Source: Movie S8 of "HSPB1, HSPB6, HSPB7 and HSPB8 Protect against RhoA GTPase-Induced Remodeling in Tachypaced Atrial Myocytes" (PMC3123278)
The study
The authors use HL-1 cells, a line derived from adult mouse atria, as a culture model of the fast beating rate of atrial fibrillation. Cells are paced electrically at 4 Hz (tachypacing) or at 1 Hz (normal pacing, control). They are transfected with one of ten human small heat shock proteins (HSPB1 to HSPB10) or an empty vector, and their calcium transients are compared.

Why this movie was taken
It is one of a series, one movie per condition. These cells overexpress HSPB6 and were tachypaced at 4 Hz for 8 hours before filming. They are loaded with the calcium dye Fluo-4-AM (green, brighter when calcium rises). Single panel, live spinning-disc (Nipkow) confocal, 40x objective, 37°C; recordings were made during 1 Hz stimulation. 200 frames; the caption gives 2 ms intervals, which would make about 0.4 s in total, but no clock is printed to check this. No scale bar.

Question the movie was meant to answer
How does the calcium signal in these HSPB6-overexpressing cells behave over time after tachypacing?

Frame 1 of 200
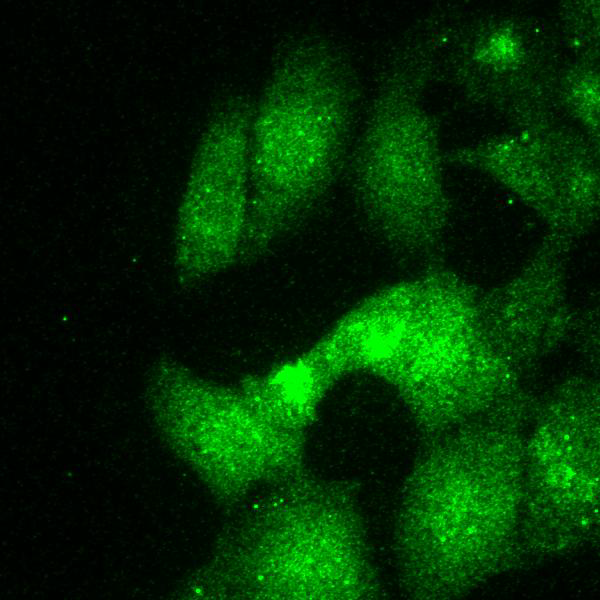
These are HL-1 atrial myocytes, in which each beat should be a calcium cycle. Normally an action potential opens L-type calcium channels, the entering calcium triggers ryanodine receptors to release far more from the sarcoplasmic reticulum, and SERCA and the sodium-calcium exchanger then clear it. Gap junctions let neighbouring cells fire almost together. In atrial models, hours of rapid pacing are known to shrink this transient, partly through reduced L-type current. The experiment asks whether cells overexpressing HSPB6, a small chaperone linked in other work to actin and, through protein phosphatase 1, to phospholamban (PMC5465041), can still produce transients at 1 Hz after 8 hours at 4 Hz.

The myocytes here form a loose, incomplete layer, with elongated cells at its edge, broader ones touching farther in, and gaps between. Fluo-4 gives most of them a moderate, diffuse cytoplasmic signal with no wave front or local release. One frame cannot tell whether that is rest, a sustained rise or the middle of a beat. The arched cell region beside the round gap is brighter, with two saturated patches; these and the small puncta are probably dye trapped in organelles, though locally high calcium is possible. Fluo-4 is not ratiometric, so each cell's change over time will tell more than its brightness now.

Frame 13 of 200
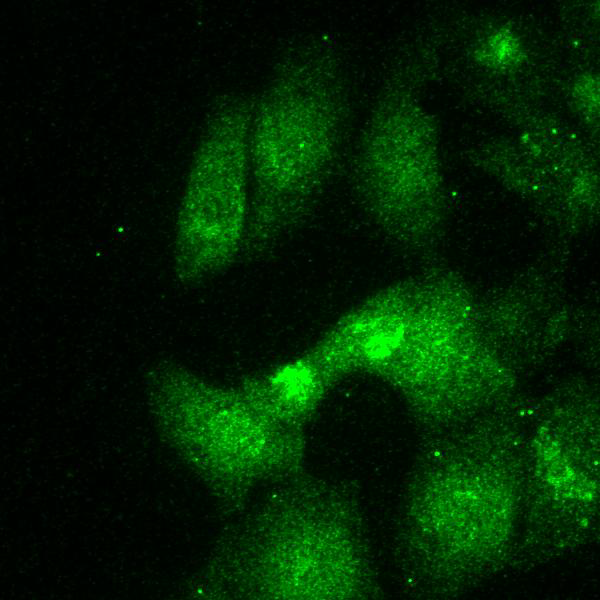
The myocytes are clearing calcium from their cytosol at the end of a transient, probably with SERCA returning it to the sarcoplasmic reticulum and the sodium-calcium exchanger expelling it. Diffuse Fluo-4 signal falls in most cells together with no travelling front, as expected if they had fired nearly in step, so calcium was still raised at frame 1. The pointed cell across the gap loses about half its signal, and the broader elongated cell and the rounded lower cells lose a fifth to a third.

Bleaching could also dim the whole layer, but the loss is too uneven. The narrow partner of the broader elongated cell falls by only about 5%, and the granular patch in the cell at the right edge persists while the cytoplasm around it darkens. That fits trapped dye outlasting a cytosolic fall, though only a later rise would settle it. The whole field also flickers by roughly a tenth about every four frames, so single-frame changes of that size say little. At the captioned 2 ms, this drop would take about 24 ms, quick for cardiac calcium removal, so I would not derive a rate.

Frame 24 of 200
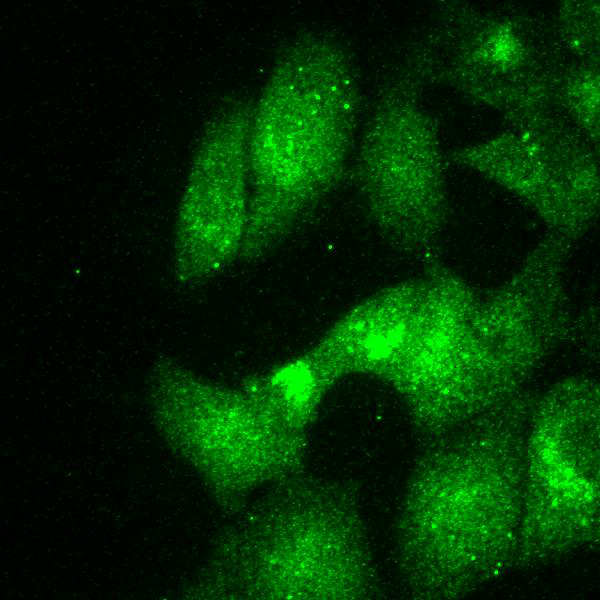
A new calcium transient has begun across most of the layer. The myocytes stay low, apart from flicker, through about frame 22. By frame 24, Fluo-4 has risen sharply in the broader paired cell and the pointed cell, and has begun to rise in the right part of the arched region with its dim neighbour, the right-edge cell and the rounded lower-right cell. A jump this abrupt in cells that do not all touch fits the stimulus triggering sarcoplasmic reticulum release through ryanodine receptors. It also rules against bleaching as the main cause of the earlier dimming.

The cells are not exactly in step. The broader paired cell has made about three quarters of its rise, while the right-edge cell and the lower-left cell have made about a third or less and the lower-middle cell about a fifth. The narrow paired cell and the third elongated cell hardly exceed the flicker. They may be poorly excitable, uncoupled or injured, or may simply differ in HSPB6 level; the movie cannot say which.

Frame 1 lay partway down the preceding decay, so the beat interval is longer than 24 frames. If it is one second, frames are less than about 40 ms apart, but nowhere near 2 ms; another beat would test this.

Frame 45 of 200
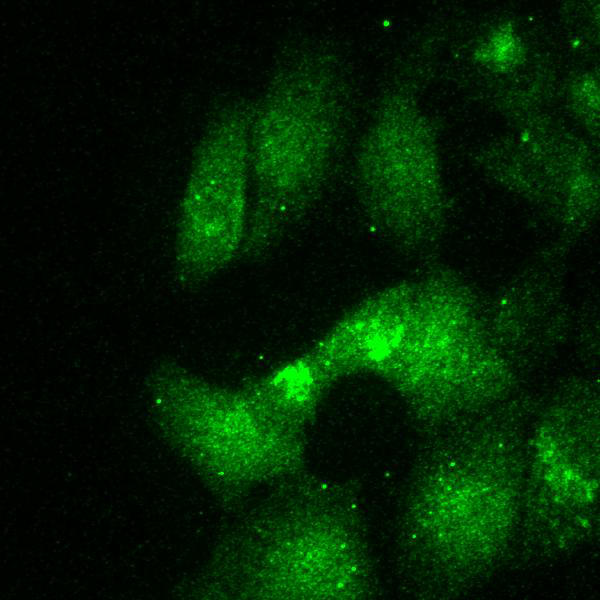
The responding myocytes complete a full calcium transient here: a rise to a peak within two to four frames, near frames 25 to 27, then a slower return as removal overtakes release. The rise is largest in the pointed cell, about threefold over rest, then in the arch's dim neighbour and the right-edge cell, nearly threefold; the broader paired cell, arch and rounded lower-right cell roughly double. The lower-middle and lower-left cells also respond, by about 50% and 45%. The narrow paired cell and third elongated cell rise only about 15%, little more than the flicker.

Clearance differs between cells. The right-edge cell, the arch's neighbour and the broader paired cell have lost half their rise by about frames 29 to 30, but the arch and all three lower cells only by about 35 to 37; they settle around frames 40 to 46. This spread probably reflects different SERCA and exchanger activity, though dye buffering, and saturation in the arch, could prolong the apparent signal.

The right-edge cell's granular patch outlasts its cytosolic transient, supporting trapped dye. At 2 ms per frame the whole transient would last about 45 ms, implausibly brief, so a longer interval remains likelier. HSPB6's contribution needs the control movies.

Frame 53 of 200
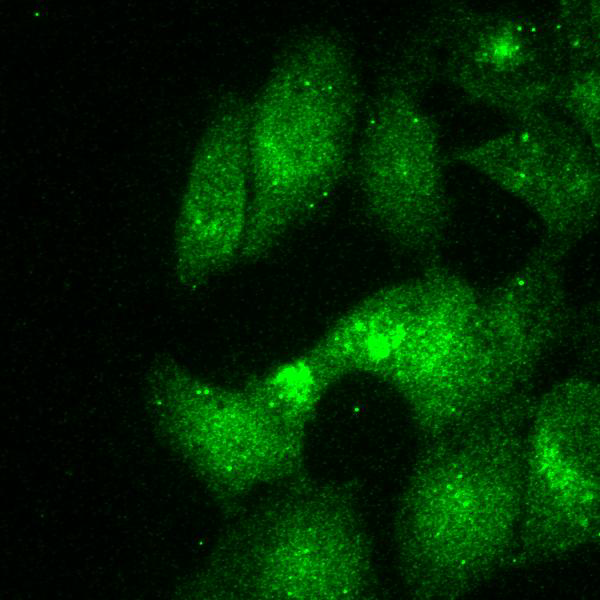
The same myocytes fire a second time, so their sarcoplasmic reticulum has refilled enough to support another release. After several frames near baseline, Fluo-4 begins to climb between frames 52 and 53 in the broader paired cell, the pointed cell, the right part of the arch with its dim neighbour, and the right-edge cell, where diffuse cytosolic signal surrounds the persistent granular patch. The lower-left and lower-right cells start in the same frame. This near-simultaneous onset, with no visible front, fits a shared electrical trigger, though spontaneous, coupled firing is not excluded.

The cells again start in a slight order. The broader paired cell has made more than half its rise, the right-edge cell about a quarter, and the lower-middle cell about a tenth, so its release lags by part of a frame. The narrow paired cell and third elongated cell show no clear jump, as at the previous onset. That makes chance failure on one beat less likely and suggests a lasting difference in excitability, coupling or calcium handling.

Onsets are about 29 to 30 frames apart. If each follows a 1 Hz stimulus, frames are roughly 34 ms apart; 2 ms would imply about 17 beats per second, which is implausible.

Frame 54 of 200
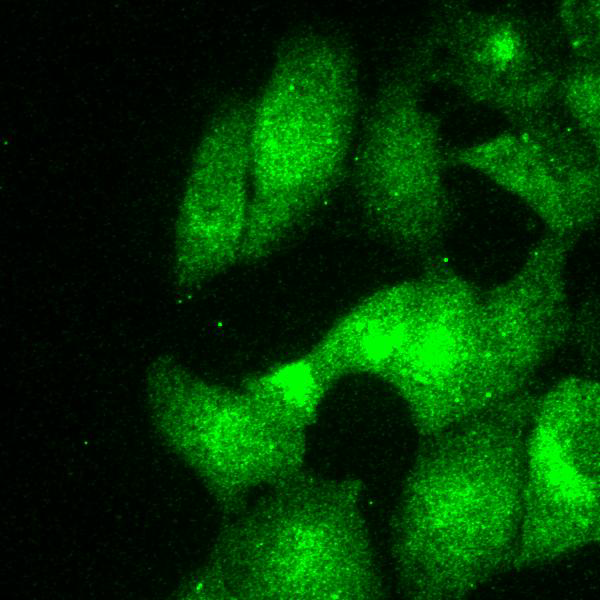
The responding myocytes are in the steep upstroke of their second beat, when ryanodine receptors release calcium faster than SERCA and the exchanger remove it. Fluo-4 rises within one frame in the broader paired cell, the pointed cell, the arch with its dim neighbour, and most strongly the right-edge cell, which makes about three quarters of its rise in this step. About a tenth of the brightening is field-wide flicker. The spacing remains about 30 frames. If that is one second, this step takes about 33 ms, plausible for cardiac release.

The right-edge cell's patch brightens too, and a new saturated area appears in the arch. Trapped dye alone therefore cannot explain the patch; it probably includes calcium-responsive perinuclear cytoplasm, or overlies it. Saturation now hides the true peaks there.

The rounded lower cells also release calcium in this step. The lower-middle cell, barely risen one frame earlier, now makes most of its rise, and the lower-right cell nears its peak. The narrow paired cell and third elongated cell gain little beyond the flicker, so the difference between cells persists.

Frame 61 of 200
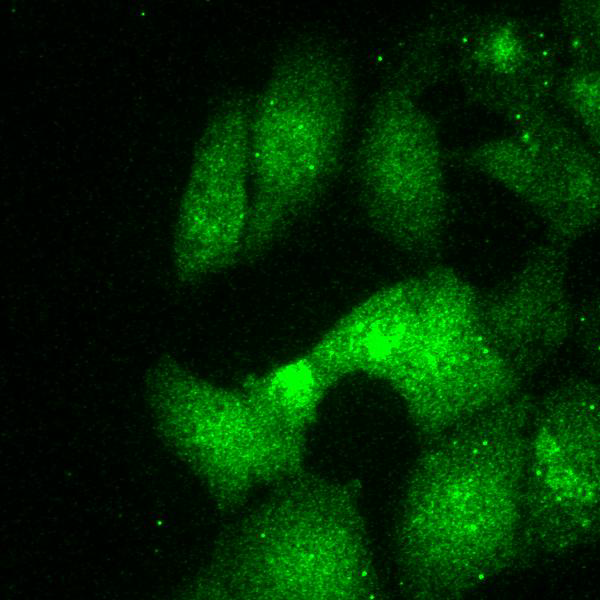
The myocytes are now removing the calcium of their second beat, and each cell does so at its own pace. The right-edge cell is already at its peak at frame 54; its patch has lost half its rise by about frame 57 and its diffuse Fluo-4 signal by about 59, when the arch's dim neighbour is also half recovered. The broader paired cell and the pointed cell peak around frames 54 to 55 and reach half by about 61. The arch is slower and remains well raised at frame 61, but so do the lower-left and lower-middle cells, so slow clearance is not special to the arch. The first beat had a similar order, so these are probably stable differences in SERCA and exchanger activity, or in dye load.

As the neighbour darkens, a sharp border with the arch appears. These cells fire nearly together but do not visibly equalise their calcium, so clearance looks local to each cell.

In the right-edge cell, a granular remnant outlasts the fall, suggesting that its patch combines compartmentalised dye with responsive cytoplasm. At about 33 ms per frame, half of its transient is cleared in roughly 100 to 170 ms.

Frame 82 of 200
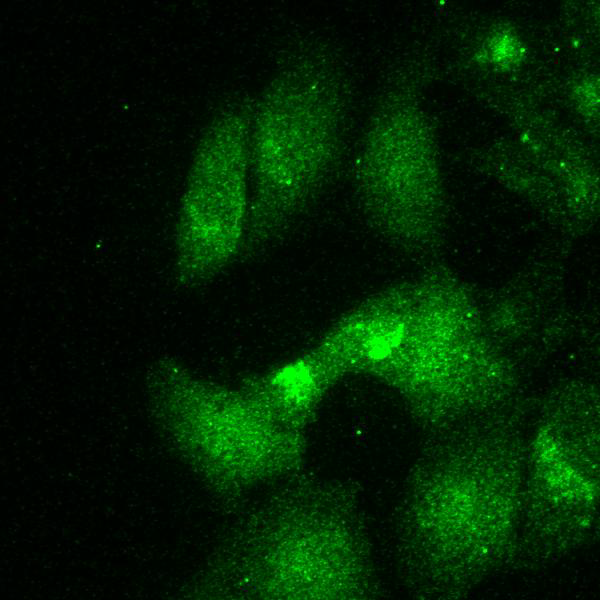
The myocytes finish relaxing from their second beat and enter diastole, as calcium uptake and extrusion catch up with the earlier release. The pointed cell has lost four fifths of its Fluo-4 transient by about frame 66 and the broader paired cell by about frame 70. The arch passes half recovery near frame 66 and nears rest around frame 74, about as long after onset as on the first beat. The lower-left and lower-middle cells recover equally late, by about frames 72 to 75.

As the arch's cytosol darkens, its two saturated patches shrink to compact, persistent cores. These are probably compartmentalised dye, with the surrounding halo reporting cytosolic calcium. The narrow paired cell and third elongated cell drift down by only about a tenth. A small transient of their own would do that, and so would scattered light from their brighter neighbours.

No extra release interrupts the decline, so these cells show no sign of early afterbeats here. A 29 to 30 frame rhythm predicts the next onset at about frames 82 to 83; none is evident yet.

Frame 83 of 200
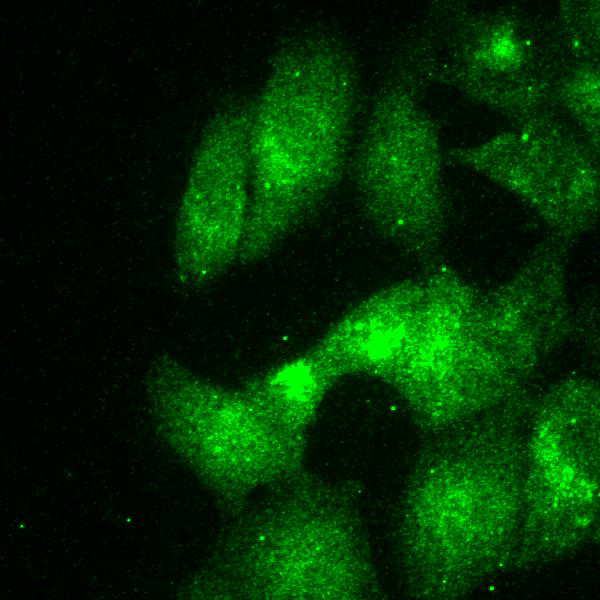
The myocytes begin a third beat, releasing calcium from the sarcoplasmic reticulum almost exactly when the earlier rhythm predicted. Within this one frame, Fluo-4 rises in the broader paired cell, the pointed cell out to its thin tip, the arch with its dim neighbour, and the right-edge cell. The lower-left and lower-right cells start with them, while the lower-middle cell again lags. Cells that do not touch start together with no visible front, and the intervals are now about 29 and 30 frames. Such regularity favours capture of the 1 Hz stimulus at roughly 33 to 34 ms per frame, although HL-1 cells can also beat spontaneously and no stimulus marker is shown.

The arch fires after only a short rest, so its slow recovery does not prevent another release. The saturated area around its right-hand core spreads again, supporting a calcium-responsive halo around trapped dye. The narrow paired cell and third elongated cell change by only a few percent beyond the flicker, a third weak response that strengthens the case for a lasting difference. This is probably still the upstroke, so beat size cannot be compared yet.

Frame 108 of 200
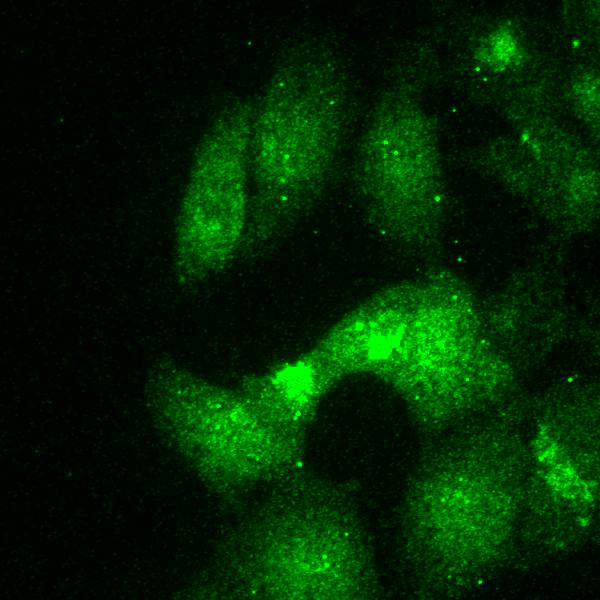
The myocytes complete a third beat, and their differences appear mainly in how long calcium stays up. The right-edge cell, the arch's dim neighbour and the broader paired cell climb steeply once more after frame 83 and peak at frames 84 to 85. The arch is close to its peak by frames 84 to 85 too, but holds a plateau to about frame 89, with saturation merging around the right-hand core; its extra glare at frame 87 is partly a flicker crest. Prolonged release, slow removal or heavy dye buffering could each hold the signal up. Atrial cells often have few T-tubules, so inward spread from the membrane could also be slow, but no such front is visible.

The right-edge cell and the neighbour have lost half their rise by about frames 89 to 90, the broader paired cell by about 92, and the lower-left and lower-middle cells by about 94. The arch is clearly last on this beat, half recovered near frames 97 to 99 and close to rest by about 104 to 108. At roughly 33 ms per frame, it relaxes for most of the cycle, leaving little diastole.

All the lower cells fire fully with the rest; the narrow paired and third elongated cells again rise only about a tenth. No extra release is evident, and the rhythm predicts another onset near frames 112 to 113.

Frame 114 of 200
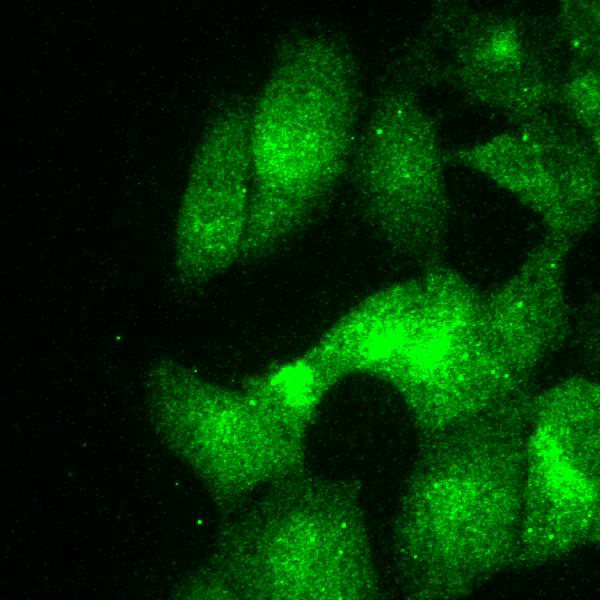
The responding myocytes fire a fourth beat, again on schedule. They stay low through frame 112, apart from a field-wide flicker at 111. Fluo-4 then rises at 113 and more strongly at 114 in the broader paired cell, the pointed cell, the arch with its dim neighbour, the right-edge cell and the rounded lower cells. Onsets are now about 29, 30 and 30 frames apart, which favours one response per 1 Hz stimulus, with the sarcoplasmic reticulum refilling each time.

In the right-edge cell, the outer cytoplasm and the central patch make about a third of their rise at 113 and complete it at 114, so there is no clear sign of release starting at the membrane and spreading inward, as in atrial cells with few T-tubules. A spread faster than one frame would be missed. The dimmer oval beside the patch lags them, which would fit a nucleus filling passively from the surrounding cytoplasm.

The narrow paired cell gains only a few percent beside its firing neighbour. Contact alone is therefore not enough to give it a full transient. Fluo-4 does not report voltage, so it may depolarise while releasing little calcium, or be poorly coupled.

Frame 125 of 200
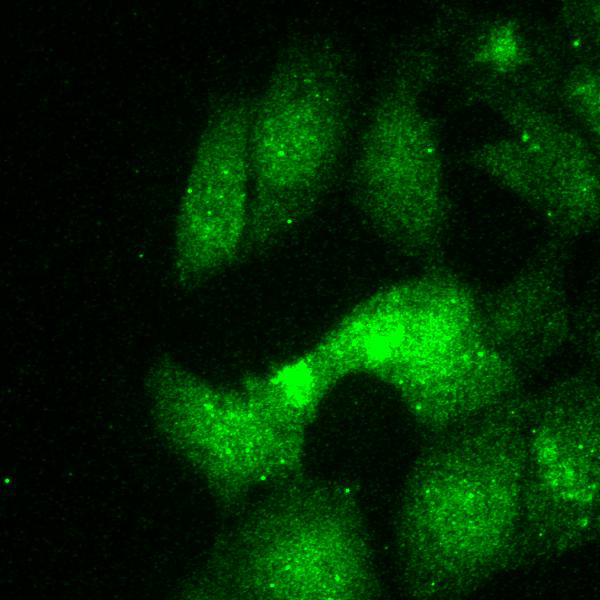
The myocytes reach the peak of their fourth beat and remove its calcium, again at cell-specific speeds. The right-edge cell peaks at frames 114 to 115 and has lost about half of its diffuse Fluo-4 signal by 118, when the arch's dim neighbour is also fading. The pointed cell and broader paired cell decline more gradually, reaching half by about frames 120 to 121. The arch peaks at about 115 to 117, saturating most widely at 116, and is still recovering at 125, as are the lower-left and lower-middle cells. These slow-clearing cells also reach their peak one to three frames after the fastest cells; prolonged release, weak uptake or heavy dye buffering could each contribute.

Both saturated areas of the arch spread at the peak and contract towards their cores, so a responsive halo surrounds each core and follows cytosolic calcium.

By frame 125 the narrow paired cell is at least as bright as its relaxing neighbour, so lack of dye cannot explain its small transient. Calcium that stays raised remains possible, but single-wavelength Fluo-4 cannot establish it.

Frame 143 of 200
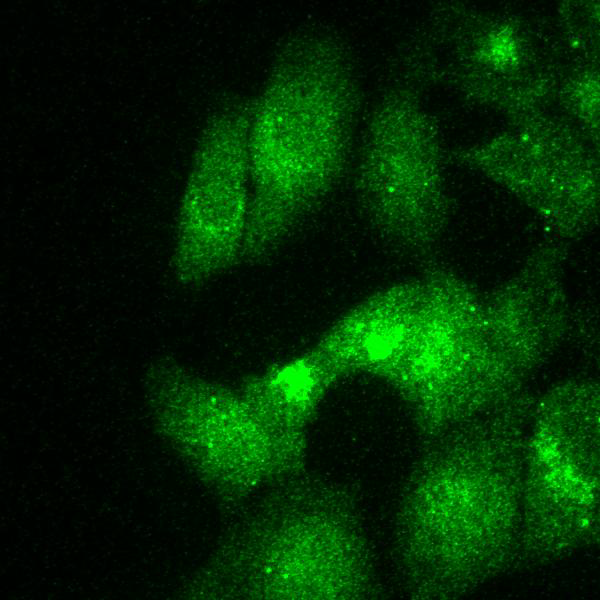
The responding myocytes finish clearing their fourth beat, rest briefly, then release calcium a fifth time. The arch loses most of its remaining Fluo-4 transient by about frame 134 and changes little through frame 140, so on this beat it gets a short diastole, roughly 200 ms at about 33 ms per frame. The lower-left and lower-middle cells recover just as late, around frames 136 to 137.

By frame 143 the signal has risen in the broader paired cell, the pointed cell, the arch's dim neighbour and the rounded lower-right cell, within a frame or two of the predicted onset, and has begun to rise in the right-edge cell. Five regular releases suggest that their sarcoplasmic reticulum reloads reliably between beats. The arch brightens mainly around a second granular area, without its wide saturation yet. The lower-middle cell has scarcely moved, and it has lagged at each onset. In the right-edge cell, outer cytoplasm and patch begin together, with no sign of rim-first release.

The narrow paired cell gains only a few percent. An oval outlined by brighter puncta, probably its nucleus with perinuclear dye, is now visible.

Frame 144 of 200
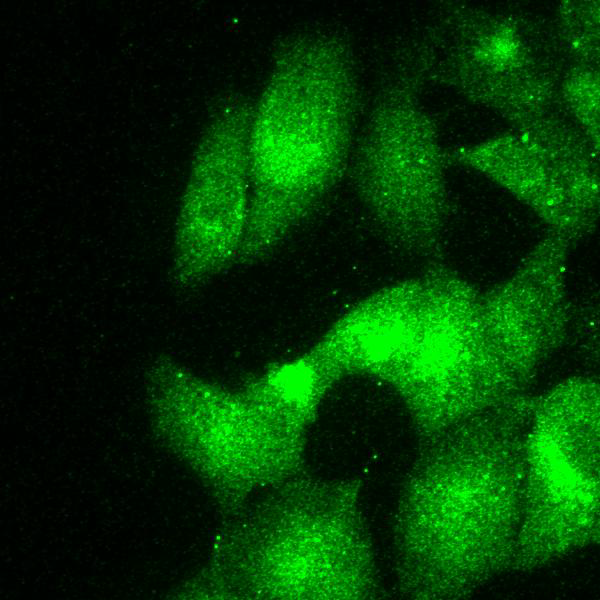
The responding myocytes are in the steep upstroke of their fifth beat, with sarcoplasmic reticulum release far outpacing removal. Within one frame, Fluo-4 climbs in the broader paired cell, the pointed cell, the arch with its dim neighbour, and most strongly the right-edge cell, whose diffuse signal nearly doubles. Its outer cytoplasm and patch surge together, giving no sign of rim-first release, although at roughly 33 ms per frame a fast inward spread would be missed.

In the arch, the second granular area saturates and nearly joins the right-hand core. These areas probably combine trapped dye with calcium-responsive cytoplasm, and saturation hides their true peak.

The rounded lower cells rise strongly at this same step. The lower-middle cell makes most of its rise here, about a frame behind the broader paired cell, so it shares the trigger but starts a little later. A real difference in conduction or in the speed of release would do this. About a tenth of the brightening is field-wide flicker, which also lifts the narrow paired cell; beyond that, this cell barely changes.

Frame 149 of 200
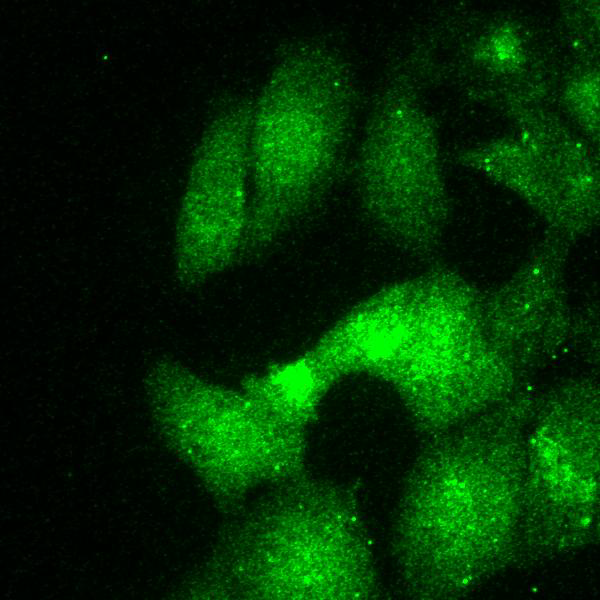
The myocytes pass the peak of their fifth beat and begin clearing calcium, again at cell-specific speeds. The right-edge cell is highest at frames 144 to 145 and has lost about half of its diffuse Fluo-4 signal by about frame 148, roughly 130 ms at 33 ms per frame, leaving its granular remnant. The arch's dim neighbour fades over the following frames, and the border between them reappears. The broader paired cell and the pointed cell decline more gradually.

The arch stays brightest and peaks at about frame 145. The saturation of its second granular area shrinks at 145 and 146 because the whole field flickers darker, while the cytosolic signal there is still near its peak, so that area mostly follows cytosolic calcium. On this beat the arch clears faster than before and is close to half recovered by frame 149. The lower-left cell is now the slower one, still at about four fifths of its rise, so slow clearance is not fixed to the arch. Prolonged release, weak removal or dye buffering remain candidates.

The narrow paired cell shows at most a slight transient, and its relaxing neighbour falls towards its brightness.

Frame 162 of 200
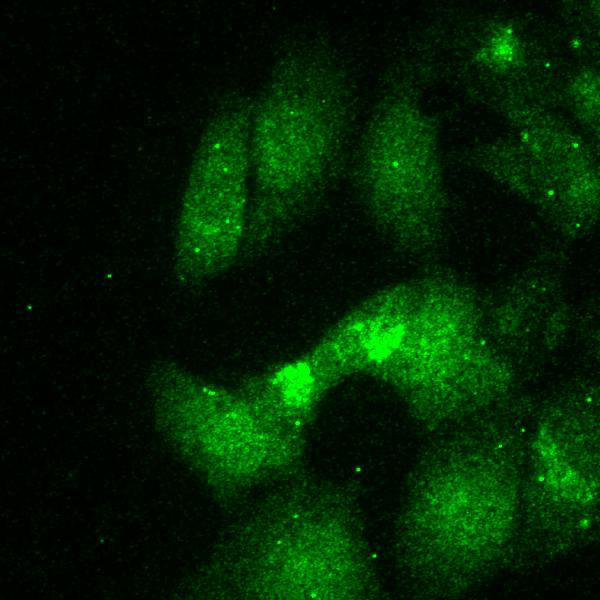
The myocytes finish clearing the calcium of their fifth beat, with SERCA and the sodium-calcium exchanger now outpacing any remaining release. The pointed cell loses most of its Fluo-4 transient by about frames 153 to 156, and its tip fades almost to background. The broader paired cell falls more gradually and is dimmer than its narrow neighbour from about frame 154. That neighbour and the third elongated cell still show no clear transient.

The arch, lower-middle and lower-right cells are close to rest by about frames 158 to 160, and the lower-left cell lags a little behind them. The arch's saturated areas contract to compact cores, as expected for trapped dye beneath a responsive halo. The brightening at frame 160 also affects non-responding cells, so it is flicker rather than an extra release.

At frame 162, about 19 frames after onset, or some 630 ms at 33 ms per frame, the upper part of the arch may still have a slow tail. No early afterbeat is evident; the rhythm predicts the next onset near frames 172 to 173.

